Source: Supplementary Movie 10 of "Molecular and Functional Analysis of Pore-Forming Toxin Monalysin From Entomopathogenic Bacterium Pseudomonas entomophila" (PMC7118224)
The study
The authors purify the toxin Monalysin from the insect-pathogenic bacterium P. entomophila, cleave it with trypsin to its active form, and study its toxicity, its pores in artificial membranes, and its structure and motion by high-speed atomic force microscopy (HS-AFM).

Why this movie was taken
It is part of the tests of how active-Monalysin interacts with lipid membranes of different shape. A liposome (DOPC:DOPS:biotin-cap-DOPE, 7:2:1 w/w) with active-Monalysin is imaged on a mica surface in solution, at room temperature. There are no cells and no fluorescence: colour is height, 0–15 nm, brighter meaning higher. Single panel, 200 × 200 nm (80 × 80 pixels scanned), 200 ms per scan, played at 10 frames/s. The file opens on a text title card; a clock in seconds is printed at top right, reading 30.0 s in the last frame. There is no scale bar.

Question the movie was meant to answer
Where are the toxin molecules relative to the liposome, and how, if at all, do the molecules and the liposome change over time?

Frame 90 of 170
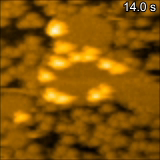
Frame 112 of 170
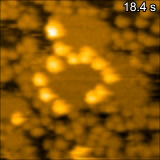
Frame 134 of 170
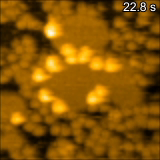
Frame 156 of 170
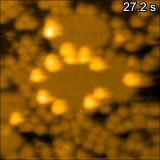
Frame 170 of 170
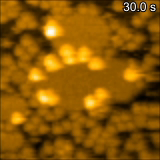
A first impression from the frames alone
Lipid does not flow out through a bead-free stretch at least as wide as the escape gap. At 14.0 s a stretch about 40 nm long, on the side away from the upper patch, has no tall bead. The sheet still ends close to the old rim there. The gap that did release the lobe is about 30 nm wide if the freed particle is ignored. A wide bead gap therefore does not by itself predict where lipid spreads, which weakens both the earlier gap-as-weak-spot idea and a simple toxin fence. The tear site, scan-line direction, local mica adhesion or unseen low molecules may set the direction.

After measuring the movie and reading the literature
A collapsing liposome spilled mainly to one side
In the one collapse filmed, a toxin-studded liposome laid its lipid down mainly on the right; a bare stretch of its lower rim let no lobe out, but that stretch reached its full width only around the collapse, so it cannot show what steered the lipid.

What could not be tested comes first: there is one rupture, in one liposome, with no toxin-free liposome and no rotated scan. The source figure that shows it, Supplementary Figure 9, cannot be displayed here; I read its legend.

The bare stretch is real. In 3 of 3 scans after collapse the beads bordering it are 40-43 nm apart, against 30-31 nm at the opening that released the lobe. Measured as clear opening between the broadened beads, the order reverses in 3 of 3 (13-14 against 16-18 nm). So 'at least as wide' depends on the measure. Lipid did spread mainly to the right: of the mica that was dark just outside the old rim, 95-98% on the right became covered, against 0-6% in all five lower sectors and 9% in a distant control. The left was already crowded and the top already covered, so little can be said there.

The reader compared gaps after the event. Before it, a toxin bump stood inside this stretch in 24 of 24 frames tested; in the last two scans two bumps there have become one. One scan before collapse the lower gap was 26 nm and the lower-right gap 23 nm. Both final gaps thus took shape around the collapse and cannot predict it. The narrow statement survives: for this event, gap width alone did not choose the side.

Frame 88 caught the collapse. The scan runs from bottom to top. The lower rim is still standing; then the right half drops, and within about 12-20 ms a signal near sheet level lies to the right, while the left is still high. That place shows no such signal in 4 of 4 intact frames. I infer an opening on the right with membrane laid down there. The tear site and the sliding of an upper membrane were not seen. Similar one-sided collapse of adsorbed vesicles has been described.

Bare mica explains the side poorly: the barest sectors, at lower right and lower left, stayed empty, although a particle row directly below the stretch may have stopped a small overhang, and the wider area below was more crowded than the lobe area. Tip force remains open: the collapse began under the tip and the lobe lies along the fast axis. The right lobe recedes over seconds, so a brief lower lobe in the 170-ms blind window is unlikely but not excluded.

The paper's text reports the rupture and peripheral toxins, not the spill direction, and the other movie opened has no rupture. This is one instance of a known kind of collapse, of modest interest.

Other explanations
(a) Bare mica steers the sheet. FOR: the whole lobe area was barer (0.65) than the area out to 44 nm below the gap (0.37), and a particle row begins 8-10 nm below the rim. AGAINST: the barest near sectors, 40, 60 and 120 degrees (dark 0.72-0.83), filled 0.01-0.06, while the right (0.57-0.62) filled 0.95-0.98. As main cause 0.12; particles directly below may still have stopped a small overhang.
(b) Tip or fast-scan push. FOR: lobe lies along the fast axis; onset is under the tip; streaks in frames 85 and 88. AGAINST: the dome survived more than 60 earlier frames, and I did not determine the trace direction. As trigger 0.5, as direction-setter 0.2.
(c) Gaps as weak spots, beads as fence. FOR: the lobe passes through an opening in the ring. AGAINST: lower and lower-right gaps were 26 and 23 nm one scan before, and 1 of 2 spilled. The bead changes of frames 86-88 occurred on the lower rim, not on the side that spilled. 0.15.
(d) Unseen low molecules in the stretch. The sheet there is level at frames 89-91; a mid-height object appears in frames 156 and 170. 0.05.
(e) Lower lobe that retracted before the first full scan. Blind window about 170 ms; no trace at 13.8 s, but the right lobe does recede over seconds, so retraction occurs in principle. 0.05.

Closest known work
Nearest opened: PMC2680641 (passages). Same: an adsorbed vesicle opening at its strained edge, the top membrane coming down on one side or next to the bottom one; it cites Jass, Tjarnhage and Puu 2000 (single-liposome AFM; not found in the search, not opened). Differs: silicon dioxide, no toxin rim, no line-by-line timing of one collapse. Left as new: only the gap map and within-scan timing of this single toxin-rimmed collapse.
PMC7118224 (opened): the same event; rupture reported, direction not found in text.
PMC3588056 (passages): bilayers from vesicles on mica; nothing on spill direction in what I read.
PMC5102442 (abstract only): pinning shapes ruptures in stacked bilayers; different geometry.

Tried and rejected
My first draft said one bead moved 12 nm left; the per-frame list equally allows two bumps becoming one, so that is withdrawn. 'One side only' is narrowed to 'mainly right' because left and top cannot be tested. Mica steering is lowered after the sector test. The smooth-sheet mask undercounts beneath beads, so its negative excess values were dropped. Automatic rim gaps in frames 84-85 include outer spots or missed bumps, so 86-87 were used. The lower edge over the whole movie leaks into particles in some frames. Drift or splice: frame 87 to 89 background shift is 2-5 px, against a lobe over 30 px long.

